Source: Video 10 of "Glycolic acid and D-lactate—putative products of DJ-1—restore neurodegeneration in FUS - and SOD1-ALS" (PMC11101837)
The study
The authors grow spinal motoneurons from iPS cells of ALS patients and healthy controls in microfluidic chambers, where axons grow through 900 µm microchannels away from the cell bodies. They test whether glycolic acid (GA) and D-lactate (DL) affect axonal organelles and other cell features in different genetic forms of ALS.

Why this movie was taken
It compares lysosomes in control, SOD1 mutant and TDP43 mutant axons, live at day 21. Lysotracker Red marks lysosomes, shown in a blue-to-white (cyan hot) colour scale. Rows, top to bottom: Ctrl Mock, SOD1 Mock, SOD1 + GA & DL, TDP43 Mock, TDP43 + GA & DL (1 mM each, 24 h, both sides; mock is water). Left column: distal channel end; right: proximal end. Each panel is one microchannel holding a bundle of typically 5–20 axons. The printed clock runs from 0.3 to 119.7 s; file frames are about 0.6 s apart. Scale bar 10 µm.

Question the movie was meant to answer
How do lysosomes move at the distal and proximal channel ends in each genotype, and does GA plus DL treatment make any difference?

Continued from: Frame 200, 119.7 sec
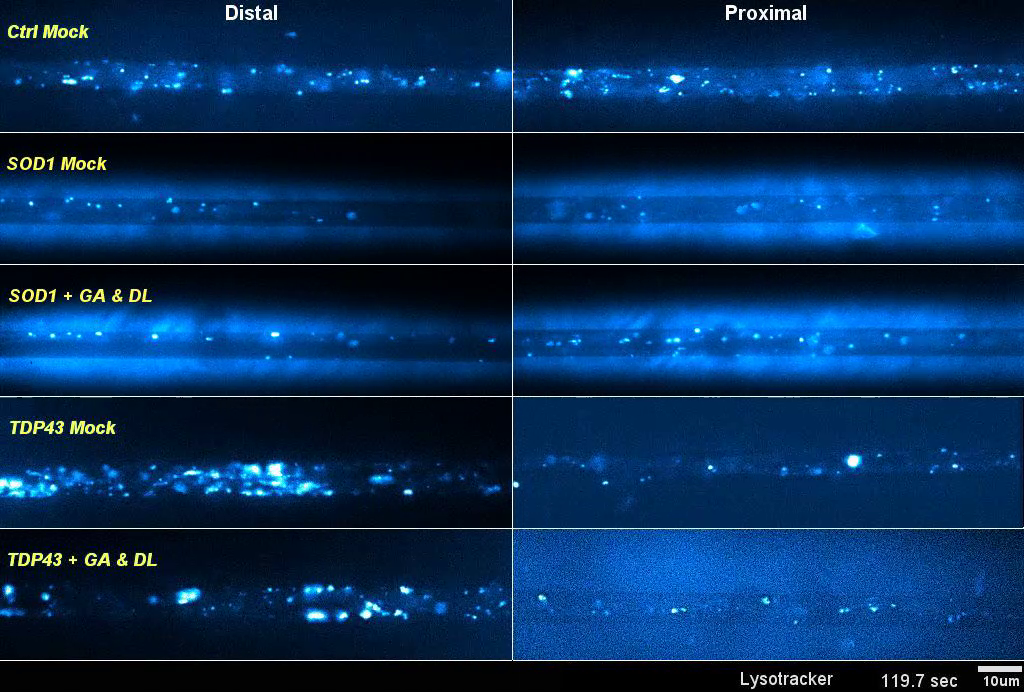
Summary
Motors move acidic lysosomes along axonal microtubules: kinesin mainly outward, dynein toward the soma, with many organelles parked between runs. In all five conditions most lysosomes were parked. Control and SOD1 axons both carried long runs, at about 1–2 µm/s. Control axons moved the most lysosomes, mainly at the distal end, almost all away from the proximal side: for example about 55 µm in 23 s (17–41 s) and, proximally, about 48 µm in 38 s (51–89 s). SOD1 mock axons ran one lysosome over 60 µm outward in the first 38 s and others tens of micrometres inward throughout. Treated SOD1 axons carried one lysosome across the whole distal panel, about 115 µm in 62 s (35–98 s), without a visible stop. Pauses in SOD1 mock axons were brief and reversible. TDP43 axons, treated or not, kept their large distal bodies in place for two minutes; only a few small lysosomes crept several micrometres.

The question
The movie answers partly. Among tracked lysosomes, the share moving at 0.5 µm/s or more over 3.6 s was about 12% in control, 15% in SOD1 mock and 10% in treated SOD1 axons distally, and about 3–7% proximally. It stayed below 1% at both ends in TDP43 axons, with or without GA plus DL, so I saw no mobilising effect there and no clear one in SOD1. Earlier work from this group also found slowed distal transport in TDP43 mutants, with residual motility (PMC6233479), so this channel is an extreme case. The less crowded distal TDP43 lysosomes after treatment were already present at 0.3 s and may reflect channel differences. One channel per condition, haze and lost proximal TDP43 mock frames prevent a firm conclusion.

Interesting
1. Small distal TDP43 puncta hold position too, so size alone may not explain retention. Lost tracks, low ATP, missing motor adaptors or dying axons are possible. Confidence is high for immobility here, low for cause. Image microtubules, mitochondrial potential and a second cargo in the same axons.

2. Control runs were over 90% outward, SOD1 runs mostly inward. This group's convention puts the soma on the proximal side (PMC6233479), so control cargo would be mainly kinesin-driven. But another control channel in this study runs mostly inward, and two ends of one SOD1 condition run opposite ways, so some images may be mirrored. Confidence in direction is low. Mark the soma side in each recording.

3. TDP43 mock axons pack large bodies distally but hold sparse lysosomes proximally, which could mean failed return or swelling. Confidence is low for the genotype. Count axons per channel, compare isogenic lines, and add LAMP1 with a degradation reporter.

4. Treated SOD1 lysosomes met by about 90 s; then a small one left outward and a bright one inward, while another stayed. Passing in neighbouring axons is likelier than fusion, but brief docking is possible. Load two dextrans in sequence and look for content transfer.

